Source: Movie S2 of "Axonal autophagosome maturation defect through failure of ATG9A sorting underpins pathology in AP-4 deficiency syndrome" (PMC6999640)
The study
The authors use mice lacking the AP-4 epsilon subunit (ap4e1 knockout, KO), a model of the human neurological disorder AP-4 deficiency syndrome, and compare their brains and cultured neurons with those of wild-type (WT) littermates, including how autophagosomes form and behave in axons.

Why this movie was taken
It is one of a pair (S1 and S2) of live recordings of the distal-most 75 µm of the axon of cultured mouse hippocampal neurons at 6-7 days in vitro. The file carries no genotype label; from the order it is probably the KO axon, with S1 the WT, but this is not certain. Neurons were transfected with RFP-LC3, which marks autophagosomes from early to late stages. The signal is pseudo-coloured by intensity. Single panel, widefield, 60x objective, 37°C, 1 frame every 1.5 s for 6 min (240 frames), about 0.133 µm per pixel. No clock or scale bar is visible, and the direction of the cell body is not marked.

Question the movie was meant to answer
Do RFP-LC3 structures in this stretch of axon move, and if so how far, how fast, in which direction, and with what pauses?

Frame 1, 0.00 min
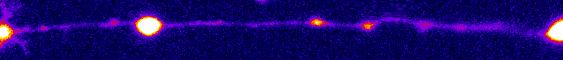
This is the last stretch of a hippocampal axon, where cytosolic LC3 becomes lipid-coupled to growing autophagosome membranes, so RFP-LC3 appears both as a diffuse haze and as concentrated spots. In other work on cultured neurons, autophagosomes form mostly near the axon tip, with membrane supply helped by ATG9A vesicles. They then travel along microtubules toward the soma, driven mainly by dynein, and mature by fusing with late endosomes and lysosomes. AP-4 packages ATG9A for export from the trans-Golgi network, and without it ATG9A is held there (PMC5940238), so its loss could starve the distal axon of ATG9A and disturb autophagosome formation or maturation. The recording asks whether LC3 structures here move.

At the start, the axon holds LC3 in a few places: one very intense body within the shaft, intense accumulations at both ends of the field, and several smaller puncta between them. The shaft body spans roughly 3 µm, large for a single autophagosome, so it is probably an LC3-filled swelling or a cluster, although saturation exaggerates its size. Fine processes around one end accumulation suggest a growth cone or branch point, but do not establish polarity. Beyond the bright pair of puncta and their dimmer neighbour, the shaft also carries a weak, elongated LC3 patch about 1.5 times its surroundings, too diffuse to call an autophagosome. One frame cannot reveal motion or genotype.

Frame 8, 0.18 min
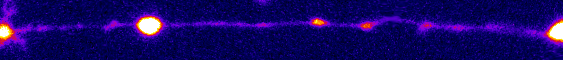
The brighter LC3 structures stay put over these 11 s. The large shaft body and the two brightest puncta beyond it keep their places along the axon to within a few tenths of a micrometre, with no run in either direction. In other neuronal cultures, autophagosomes on a dynein-driven run cover roughly 0.3 to 0.8 µm per second, so a run lasting this whole interval would have carried them about 3 to 9 µm, which would be obvious here. They may be paused, tethered, still forming or held in swellings; eleven seconds cannot separate these, and pauses of this length also occur in mobile autophagosomes.

The dimmer RFP-LC3 in the thin shaft between them brightens and fades from frame to frame without a spot I can follow. It could include small moving carriers, but drifting cytosolic LC3 and noise would look the same. The accumulations at both ends also persist, so polarity and genotype remain open.

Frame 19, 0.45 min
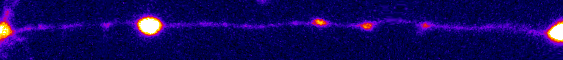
One faint LC3 structure makes a small move while the rest of this axon's LC3 population makes no net progress. Just outside the large shaft body, on the side away from the brighter puncta, a stretched patch of RFP-LC3 shifts a little under 1 µm away from the body, mostly between 0.23 and 0.35 min, then stops and ends up more compact. At about 0.1 µm per second this is slower than a typical dynein-driven run, so it is probably a short, hindered motor step or LC3 membrane drawing together. Bending of the axon or two overlapping structures could look similar.

The two brightest puncta lengthen slightly toward each other around 0.28 to 0.35 min, then return to their starting places. That would fit tethered organelles or weak opposing motor pulls, but the excursion is only about half a micrometre. The large body stays fixed, so a swelling or stalled cluster remains likely. Polarity is still unknown.

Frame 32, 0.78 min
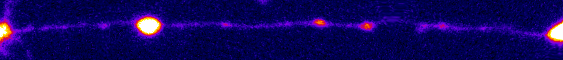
Two small LC3 structures make short, probably motor-driven steps in this interval, while the larger LC3 structures stay held. The dim punctum beyond the bright pair, on the side away from the large shaft body, keeps its place until 0.73 min. By 0.78 min a compact spot lies about 2 µm further from the pair, with weaker LC3 left behind. One carrier leaving a cluster would fit, at roughly 0.7 µm per second, within the range for axonal autophagosomes. A separate structure coming into focus could look the same, and only later positions will show whether it keeps going.

Between the large body and the pair, a faint LC3 spot holds until 0.60 min, then moves about 2 µm toward the body by 0.73 min. By 0.75 min it is gone, and a stationary faint spot 3 µm further along that path is double and brighter. It has probably joined that spot, about 8 µm from the body's edge, although a last step of nearly 2 µm per second would be fast and loss of focus is possible. The opposite direction of the two moves argues against one shared flow. The body and bright pair remain anchored. Outward and inward cannot be named without polarity.

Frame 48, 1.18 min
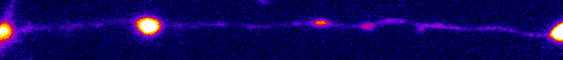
The run suggested at 0.78 min does not continue. The RFP-LC3 spot beyond the bright pair stays within about half a micrometre for the next 24 s, with the weaker LC3 still beside it. That leaves a short step followed by a pause, or a separate structure that was already there, so my earlier reading of a motor-driven carrier is weaker.

Beside the outer punctum of the pair, LC3 reaches into the neighbouring arched segment around 0.90 min, and that segment, about 3 µm long, stays brighter from 0.98 min while the punctum dims. LC3-bearing membrane may be spreading out of the punctum, but no discrete carrier crosses. The arch coming into focus could look the same, and smearing by video compression there makes intensity unreliable.

The clearest motion is in faint LC3. The stationary faint spot some 8 µm from the large body gives off a weaker one at 1.08 min, which moves about 2 µm away from the body by 1.18 min, at roughly 0.3 µm per second. Another faint spot creeps about 1 µm toward the inner punctum. Both go the opposite way to the step seen here before 0.75 min, so traffic in this shaft runs in both directions. The body and inner punctum remain anchored. The faint LC3 nearest the body lingers about 2.5 µm from its edge without visibly joining it, so fusion is unsupported.

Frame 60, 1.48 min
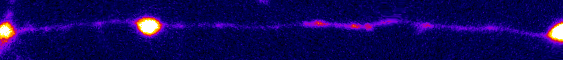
The inner punctum of the bright pair, stationary for over a minute, now releases a mobile LC3 carrier. It becomes longer on the side facing the outer punctum from about 1.23 min. Between 1.38 and 1.43 min a discrete spot appears about 2.5 µm along that side, and by 1.48 min it is another 1.4 µm on, just short of the outer punctum. The punctum left behind loses about a third of its signal and is more drawn out, so it was probably a cluster or a tubulating organelle rather than one anchored autophagosome. The speed, roughly 0.5 to 0.9 µm per second, fits microtubule motors, probably dynein if the soma lies that way, which remains unknown.

On its other side, the inner punctum first gains LC3: the faint spot that had been creeping toward it arrives by about 1.25 min and stays as a shoulder. Between there and the large body, the weak spot that left the stationary one continues away from the body, about 6 µm in all by 1.43 min, while another covers 3 µm toward the body from 1.31 min. Such opposed runs in one short stretch fit individually motored carriers, not flow.

Beyond the pair, the spot that stepped outward at 0.78 min drifts back about 1.7 µm by 1.33 min, rejoining the weaker LC3. This favours a tethered structure pulled by opposing motors over a processive carrier. The large shaft body stays fixed.

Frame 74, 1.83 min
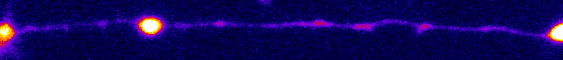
The carrier released from the inner punctum does not travel on: most of it reaches the outer punctum and stops there. It pauses about 2 µm short until 1.53 min, then crosses within one frame interval, more than 1 µm per second, so that at 1.56 min the outer site is brighter and the carrier is gone from its waiting place. A weaker spot is left behind and moves the other way, about 1 µm back by 1.63 min; it is probably the faint spot next to the inner punctum at 1.66 min. The carrier therefore seems to have been more than one organelle, or a membrane that divided. From 1.66 min one elongated LC3 structure occupies the outer site. Widefield cannot distinguish fusion from docking or overlap, and the joint structure is only slightly brighter than before. By 1.83 min it has dimmed and stretched roughly 0.7 µm back toward the inner punctum, so it still seems tethered or pulled both ways.

The inner punctum keeps its position, so it lost only part of its LC3 membrane. About 8 µm from the large body, a faint LC3 spot becomes more compact without moving on. The body and the punctum beyond the pair also stay put. Bright LC3 has so far moved only by short transfer between held sites, and polarity remains unknown.

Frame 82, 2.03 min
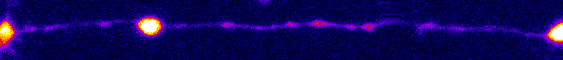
The joined LC3 structure at the outer punctum comes apart again, so its earlier meeting with the carrier was probably docking or overlap rather than complete fusion. It rounds up briefly at 1.91 min and stretches again by 1.93 min. By 2.01 min it resolves into two spots, which are about 2.5 µm apart at 2.03 min, the smaller one lying toward the inner punctum. Tubulation and fission after fusion could look the same, and I cannot tell whether this is the original carrier.

The inner punctum also gives off a small LC3 spot, this time toward the large body. The shoulder there becomes a discrete spot by 1.93 min, pauses until 2.01 min, then steps to nearly 4 µm from the punctum. A faint spot had arrived at this same side around 1.25 min, and the punctum's own signal hardly drops now, so this may be a docked organelle leaving again rather than new membrane budding. The faint spot nearer the body meanwhile creeps about 1 µm the opposite way. Mixed directions with short steps and pauses suggest opposing motors or intermittent tethering, not a shared processive run. The large body stays anchored, and polarity remains unknown.

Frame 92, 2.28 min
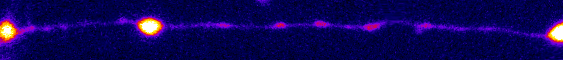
LC3 structures on both sides of the large body now creep toward it, from opposite directions, so the axon still shows no shared direction of transport. On the side away from the puncta, the faint spot that had been closing up in place advances about 2 µm, mostly between 2.11 and 2.21 min at roughly 0.3 µm per second, and stops about 2 µm short of the body. A second weak spot ahead of it at 2.08 min makes its identity uncertain, and nothing visibly joins the body.

The spot shed by the inner punctum continues about 1.6 µm toward the body until 2.21 min, then slips back slightly. At about 0.15 µm per second, with a small reversal, it is probably motor-driven but hindered.

At the outer punctum, the two spots come back together by 2.11 min, round up, and stretch toward the arch by 2.28 min. Repeated separation and rejoining favours docking or a lasting tether, though renewed fusion remains possible.

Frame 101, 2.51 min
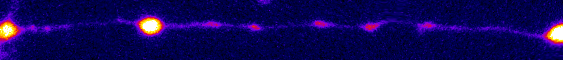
The spot shed by the inner punctum now makes the most sustained LC3 transport so far, covering about 3.5 µm toward the large body. It creeps at first, moves at roughly 0.35 µm per second from 2.36 to 2.44 min, hesitates briefly, then advances again. It now lies nearly 9 µm from the punctum that released it, so my earlier summary of movement as short transfer between held sites no longer covers it. The fixed large body and bright pair exclude drift of the whole axon. A small autophagosome on microtubules fits, probably under dynein if the soma lies that way, but the uneven speed suggests hindrance or opposing motors.

Ahead of it, the faint spot that had crept the other way stretches and shifts about 1.5 µm toward the body, mostly between 2.36 and 2.41 min, then nearly stops. Shared direction here hints at a local bias, but two structures cannot establish polarity. They remain almost 6 µm apart, so nothing has met. The spot across the body makes no further approach, and the outer punctum stays a single structure.

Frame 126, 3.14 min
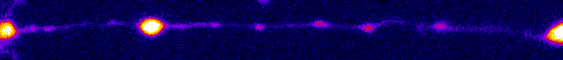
The longest LC3 run so far ends, and LC3 ahead of it divides. The carrier shed by the inner punctum stretches briefly back toward it around 2.71 min, then rounds up and holds about 8 µm away, slightly behind its furthest point. The faint structure ahead lengthens and shows two lobes by 2.79 min. From 2.86 min its leading lobe draws out toward the large body, and by 3.14 min LC3 is concentrated some 4 to 5 µm nearer the body, only about 2 µm from its edge, while the other lobe condenses where it was. LC3 signal rises near the body as it falls between the two, so membrane was probably transferred, either as a separating organelle or along a tubule. It joins weak LC3 already lying there; entry into the body is not resolved.

Beyond the bright pair, the spot creeps about 1.6 µm outward, mostly between 2.7 and 3.0 min at under 0.1 µm per second, then holds. It stays compact and separates from the weaker LC3, which keeps its place. It roughly repeats its earlier outward excursion, so it probably shuttles between opposing motors or on a loose tether; a new run cannot yet be excluded.

The spot across the body slips back by less than 1 µm, so directions remain mixed. The outer punctum stretches into the arch only transiently, and the large body and inner punctum stay fixed.

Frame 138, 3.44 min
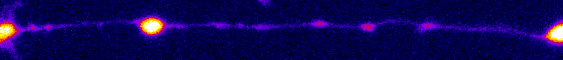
Two LC3 structures move now. The spot beyond the bright pair gives up its outward excursion, sliding back about 1.7 µm toward the pair. Half of this comes in one step between 3.19 and 3.24 min (near 0.3 µm per second). It then holds until 3.39 min, steps again, and ends beside the weaker LC3 it had left. A second out-and-back cycle favours opposing motors or a loose tether over a new run.

Across the large body, the faint spot that had been slipping back reverses and covers the remaining gap, creeping about 2 µm at roughly 0.13 µm per second until 3.39 min. By 3.44 min only a weak shoulder remains at the body's edge. It has probably reached the body, so LC3 has now approached it from both sides, but docking, fusion or loss of focus beside that saturated signal cannot be separated.

The carrier shed by the inner punctum makes no net progress and ends spread and dim, as does the faint spot ahead. The large body and bright pair stay anchored; polarity remains unknown.

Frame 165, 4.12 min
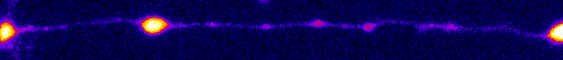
The LC3 structure beyond the bright pair makes its largest outward step yet, about 3 µm. It holds until 3.77 min, moves by 3.89 min at no less than 0.4 µm per second, then stops while weaker LC3 stays behind. That speed fits a motor run, but a third stop-and-go outward move still suggests intermittent motor engagement or a loose tether.

The carrier shed by the inner punctum slips back nearly 1 µm. The faint spot ahead resolves into two about 1.6 µm apart around 3.72 min, which draw together again by 4.02 min about 1 µm nearer the large body. Across the body, another very faint LC3 spot probably advances about 3 µm toward it between 3.87 and 4.12 min, at roughly 0.2 µm per second, so local direction stays mixed. The body tapers toward the puncta by 3.89 min, perhaps as a small LC3 structure docks or leaves there.

At the end accumulation with fine processes, the nearest punctum spreads into LC3 continuous with the accumulation, and a faint process reaches out and weakens again. This motility modestly favours a growth cone, though branch-point filopodia could look the same. If so, the soma lies at the other end, and the longest run was away from it, against my dynein suggestion.

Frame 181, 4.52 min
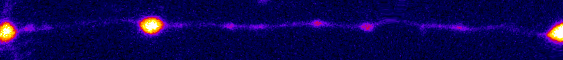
The faint LC3 spot nearest the large body reverses again and becomes the most mobile structure here. It holds until 4.24 min, then moves about 2.5 µm away from the body by 4.52 min, with a stop around 4.32 to 4.39 min and an average near 0.15 µm per second. If the end with fine processes is the growth cone, this heads toward the soma and could be dynein-driven, but repeated reversals and slow progress fit competing motors or hindrance better than an established retrograde run.

The carrier shed by the inner punctum slips less than 1 µm toward the body and dims. The two approach to roughly 4 µm without meeting, so neighbouring structures still move in opposite directions. The body loses its taper and rounds up between 4.24 and 4.39 min, with no carrier clearly leaving, so a departure is unsupported.

The structure beyond the bright pair creeps another 1 µm outward rather than returning, which modestly weakens the loose-tether reading. The bright pair stays anchored.

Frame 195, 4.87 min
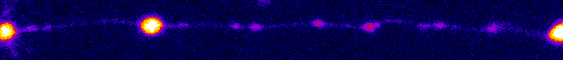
The LC3 structure beyond the bright pair now makes a real motor-driven run. It moves about 4 µm further from the pair between 4.52 and 4.62 min, averaging near 0.65 µm per second and approaching 1 µm per second in the second half, within or slightly above the usual range for axonal autophagosomes. It then slips back a little under 1 µm and creeps about 1.4 µm onward. With its earlier steps it has gone roughly 8 µm since 3.77 min without returning, so the loose-tether reading no longer holds. An autophagosome intermittently engaged by motors fits better. If the end with fine processes is the growth cone, it is heading toward the soma, as dynein would take it.

Behind it, some of the weaker LC3 condenses into a compact spot by 4.79 min, probably membrane or a second organelle left behind.

The carrier shed by the inner punctum and the spot nearest the large body tighten and approach to under 3 µm, still separate. The outer punctum extends briefly toward the arch; the inner one and the large body stay fixed.

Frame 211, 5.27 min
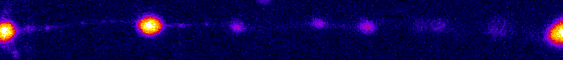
The carrier shed by the inner punctum finally meets the faint LC3 spot nearest the large body. The two close to about 2.2 µm by 4.95 min, then the carrier crosses the gap by 5.00 min, at roughly 0.6 µm per second. That speed fits a motor step; if the fine-process end is the growth cone, it runs away from the soma, probably by kinesin. The spot it reaches barely moves. One brighter structure remains until at least 5.20 min, supporting arrival rather than loss of the carrier. A thin LC3 tail extends toward the inner punctum at 5.00 and 5.15 min. Fusion is possible, but the outer punctum's earlier separation shows that 16 s together could still be docking.

The structure that ran beyond the bright pair shifts only about 0.7 µm further, so its run has become another pause. The large body and bright pair stay put. The general dimming and spreading from 5.20 min is focus loss, not LC3 release or degradation.

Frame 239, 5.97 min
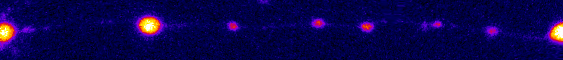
The axon ends the recording with its LC3 structures almost all paused. Every punctum sharpens again by 5.40 min with its signal restored, which confirms that the dimming was focus loss. The carrier that met the spot nearest the large body stays with it as one compact structure, now for nearly a minute. That outlasts the roughly 24 s the outer punctum's pair stayed together before first separating, so fusion is more likely, though lasting docking still fits. Together they creep about 0.5 µm toward the body after 5.62 min.

The structure that ran beyond the bright pair slips back a little under 1 µm but keeps most of its gain, so it is probably disengaged or held between opposing motors. The large body and bright pair have kept their sites for six minutes, which fits swellings or stalled clusters. LC3 structures here can move at motor speeds, but mostly in brief, reversible steps. Reduced movement of LC3 structures is reported for distal axons of ap4e1 KO hippocampal neurons (PMC5940238), but polarity here remains unproven and one axon without a genotype label cannot be tied to AP-4 loss.

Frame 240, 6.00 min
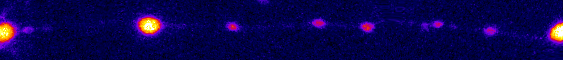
The axon's LC3 structures stay paused through this last second and a half. The structure that ran beyond the bright pair shifts about 0.2 µm back toward the pair. That is in line with its recent slip, but it is only about two camera pixels and its outline flickers as much, so it does not count as a new step. A typical motor run would have carried it roughly 0.5 to 1.2 µm in this time.

The merged or docked structure nearest the large body remains single, and the body and bright pair hold their sites. An interval this short cannot show whether the paused structures have lost active motors, are held by opposing ones or are tethered. It therefore leaves the earlier picture unchanged: long pauses broken by brief, often reversible movements in both directions, with polarity and genotype unresolved.

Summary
This distal axon carries RFP-LC3 as diffuse protein and as puncta, probably autophagosomes at various stages. In other neurons these form near the axon tip and dynein carries them somaward while they mature. Here the large shaft body and the bright pair held their sites for six minutes, which fits swellings, clusters or stalled organelles. LC3 still passed between held sites. A carrier left the inner punctum by 1.43 min and mostly reached the outer one by 1.56 min, while a weaker part turned back; the structure there split by 2.01 min and rejoined by 2.11 min. A second spot left the inner punctum's other side by 1.93 min, where a faint spot had arrived near 1.25 min. It moved toward the large body until 2.51 min, stalled, then met another LC3 spot at 5.00 min and stayed with it to the end. That spot had itself divided, sending LC3 to about 2 µm from the body by 3.14 min. A faint spot across the body reached its edge by about 3.44 min. Beyond the pair, one structure shuttled back and forth, then went about 8 µm outward between 3.77 and 5.27 min. Fainter spots ran both ways in the shaft. Brief motor-speed steps between long pauses suggest intermittent motor engagement, opposing motors or tethering.

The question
Partly answered. Smaller LC3 structures move; the large body and bright pair do not. Net displacements reached about 8 µm beyond the pair (compare 3.77, 4.52 and 6.00 min) and about 9 µm for the spot from the inner punctum (2.51 min). Faint spots covered up to 6 µm (1.08–1.43 min). Fast steps ran at roughly 0.4 to 1 µm per second, briefly more (1.41–1.48, 1.53–1.56, 4.57–4.62, 4.95–5.00 min); creeping was 0.05 to 0.35. Pauses lasted seconds to over a minute, and reversals were common. A study of mid-axon autophagosomes counted only net travel above 10 µm as directed (PMC10304398); no tracked structure here reaches that. The companion axon is also mostly paused, but one LC3 structure there covers about 15 µm in 12 s (1.36–1.56 min), away from its own end with fine processes. Movement here went both ways, and anterograde and retrograde cannot be assigned because the soma is unmarked. Faint spots and focus loss near 5.20 min limit tracking. One unlabelled axon of each kind cannot show an effect of AP-4 loss.

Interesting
First, the inner punctum gave off LC3 yet stayed in place, and the outer structure split and rejoined. These may be clusters exchanging docked organelles, or tubulating membranes. I am fairly sure of the separations, unsure of the mechanism. RFP-LC3 with LAMP1-GFP at super-resolution, plus correlative electron microscopy, would separate docking from fusion.

Second, the large body could be an axonal swelling that traps LC3 membrane, or an LC3 aggregate. Swellings along the axon are reported in cultured hippocampal neurons from ap4e1 KO mice (PMC5940238), but this one cannot be assigned. I am confident it is stationary, but saturation hides its structure. A cytosolic fill, photobleaching recovery and electron microscopy would test this, with swelling counts compared between genotypes.

Third, diffuse LC3 in the thin shaft falls to about a quarter of its starting signal, while the bright pair's puncta end roughly 20 to 40% brighter than at 4.5 min. Uniform bleaching cannot do both, so LC3 may be gathering onto membranes, but a focus shift that sharpens puncta while bleaching dims the haze could. I am unsure. A lipidation-deficient RFP-LC3 (G120A) imaged under identical illumination would show how much fading needs no membrane recruitment.

